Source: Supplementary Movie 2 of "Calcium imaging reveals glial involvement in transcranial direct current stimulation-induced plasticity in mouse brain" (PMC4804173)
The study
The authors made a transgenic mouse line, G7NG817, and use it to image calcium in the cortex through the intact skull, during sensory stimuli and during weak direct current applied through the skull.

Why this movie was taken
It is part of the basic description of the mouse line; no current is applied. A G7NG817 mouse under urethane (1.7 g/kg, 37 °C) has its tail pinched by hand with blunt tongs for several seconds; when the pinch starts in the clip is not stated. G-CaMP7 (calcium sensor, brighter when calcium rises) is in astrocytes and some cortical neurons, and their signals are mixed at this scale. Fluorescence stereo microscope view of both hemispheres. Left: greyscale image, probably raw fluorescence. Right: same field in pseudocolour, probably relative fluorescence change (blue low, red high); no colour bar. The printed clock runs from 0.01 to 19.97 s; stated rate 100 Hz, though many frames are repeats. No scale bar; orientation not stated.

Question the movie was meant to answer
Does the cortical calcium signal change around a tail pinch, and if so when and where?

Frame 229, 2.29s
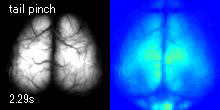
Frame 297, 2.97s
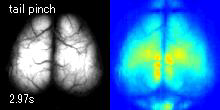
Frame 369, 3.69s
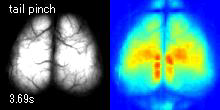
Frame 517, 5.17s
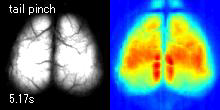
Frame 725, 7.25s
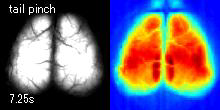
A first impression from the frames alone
Regional ranking reverses: medial cortex leads the response and ends among the lowest, while lateral cortex arrives late and persists. The change map shows the medial foci and retrosplenial edge highest at about 2.9-5.7 s, near-equality with lateral cortex at about 7-10 s, and lateral cortex clearly highest from about 12 s to the end. One common time course scaled by local gain cannot reverse a ranking, so at least two time courses or region-specific kinetics are required. Candidates are an early neuronal component plus a later astrocytic one, different noradrenaline clearance or receptor density, or blood volume dimming medial cortex late.

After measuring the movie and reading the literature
Midline cortex responds first and fades first
After a tail pinch in one anaesthetised mouse, the calcium-sensor glow rises early near the midline and in the limb area and fades fastest near the midline, while the sides and front of the cortex rise later and stay bright longer, so the order of brightest regions changes over 20 seconds.

The cause of this pattern could not be tested: there is no haemoglobin correction, second pinch or cell-specific sensor. What follows is one response in one mouse.

When the tail is pinched, the whole dorsal cortex brightens for more than 15 seconds, but not in step. The first reader's reversal is real. Nineteen of 20 medial-against-other region pairs change order; right retrosplenial against hindlimb does not, and the late gap with left M1 is tiny. Paired foci beside the midline exceed barrel-position cortex by 0.14 of the colour range at 2.9-5.7 s and fall 0.15 below it by 17-20 s, against frame noise of 0.005. Clipping and drift are negligible, and unsaturated raw pixels show the same order, though the hindlimb regions cannot be checked that way.

Two details need correcting. The frontal pole persists as long as lateral cortex, and visual cortex rises last. The fade is a gradient: persistence grows with distance from the midline in 23 of 24 bands, with dim edge pixels perhaps exaggerating it.

The reader's logic is partly right. Gain alone and gain plus delay fail, and hysteresis excludes a static saturation. But one medial curve, delayed and stretched up to 1.35-fold, fits 12 of 12 regions. Regional kinetics differ; two components are allowed, not required.

My preferred reading, at about 50%, is early activity weighted to limb and midline cortex, then a later, longer response elsewhere, probably largely astrocytic. The paper's two-photon traces show brief neuronal bursts and slow astrocyte signals, but the astrocytes also peak early and come from another mouse. Blood is the main rival, at about 30%: the gradient is centred on the midline. It would need 9-12% extra medial dimming, and vessel pixels fade about as neighbouring tissue does, yet diffuse blood volume was not measured. Fixed regional clearance is less likely, since left medial and lateral cortex decay together in one tDCS surge. In that movie one of six pairs, beside the anode, did change order.

Supplementary Figure 3B shows the reversal by eye at 7, 11 and 19 s, but legend and text discuss only size and slowness. A review from the first author's group calls the response synchronised and reports four pinches. Early neuronal and later astrocytic signals and regionally uneven haemodynamics are known. What is new is a measurement of an already printed experiment, of modest interest.

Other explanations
1. Midline haemoglobin dimming as the main cause of early medial fading: about 30%. For: persistence rises with distance from the midline in 23 of 24 bands, overall r 0.81, a geometry that fits midline vessels; PMC12119086 suggests the sagittal sinus adds to medial occlusion. Against: 9-12% extra medial attenuation would be needed, and vessel pixels fade about as neighbouring tissue does (for example 0.676 and 0.671; at the innermost band vessels are slightly lower, 0.623 and 0.635). It does not explain the earlier medial and limb rise. Diffuse blood volume is untested, and vessel contrast over time gave inconsistent results.
2. Fixed regional kinetics (noradrenaline clearance, receptor density): about 12%. For: delay plus stretch fits all regions. Against: in the tDCS surge left medial and lateral cortex decay together (end/peak 0.56 and 0.49 at 23 s, 0.24 and 0.23 at 28 s). Different mouse, awake, different stimulus, one movie: weakens, does not exclude.
3. Repeated pinches with changing drive: about 5%. A 2023 review says four pinches of 2 s. That lengthens a response but alone does not give regional shapes.
4. Display or imaging artefact: about 3%. Clipping 0.003%, drift 0.05 px or less, raw pixels agree. Against this dismissal: persistence also correlates negatively with baseline brightness (weight -0.26 beside 0.74 for midline distance), so dim edge pixels may exaggerate the gradient.

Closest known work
Nearest: PMC4804173 (source, passages and Supp. Fig. 3 opened): prints the same maps. New here is only the measurement: the ordering, its reversal, the midline gradient and the delay-plus-stretch description, in one mouse.
PMC9975744 (opened, passages; 2023 review by the first author's group): the same experiment, described as a global response synchronised across the entire cortex, slow signals from astrocytes. Differs: no regional order.
PMC10089924 (opened, passages): arousal-evoked astrocyte calcium in mouse visual cortex follows noradrenaline by seconds and occurs as neuronal activity falls. Same sequence; no cross-region ranking.
PMC12119086 (opened, passages): haemodynamic occlusion differs between cortical areas and matters in widefield. Same confound; no pinch.
PMC6518203 (opened, passages): tail shock gives early and late calcium components with different maps in mouse cerebellum. Same kind; other structure, faster.
PMC6981284 (opened, search words gave no match): astrocyte calcium and cAMP after air puff; bears little on regions.
PMC3400596 (abstract only): fast paw-evoked spread in rat cortex under urethane.
The search covers open papers' titles and abstracts only.

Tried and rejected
Left-panel brightness as main measure: rejected, hindlimb regions up to 99% clipped. Gain only, gain plus delay: rejected by fit error. Static saturation: rejected by hysteresis. Vessel/tissue contrast over time: uninformative, patches small and inconsistent; replaced by matched vessel-pixel against tissue decay. Barrel as a fixed mix of foci and visual curves: worse than a stretched foci curve. Recurrence in the tDCS surge: 5 of 6 pairs show no early-high, late-low change, but right medial-anterior against posterior cortex near the anode goes from +0.16 to -0.03, and left retrosplenial against lateral stays near zero; areas there were placed by eye. Glow behind and in front of cortex, peaking at 2.6-3 s and 4.5-6 s: source unknown, not pursued.

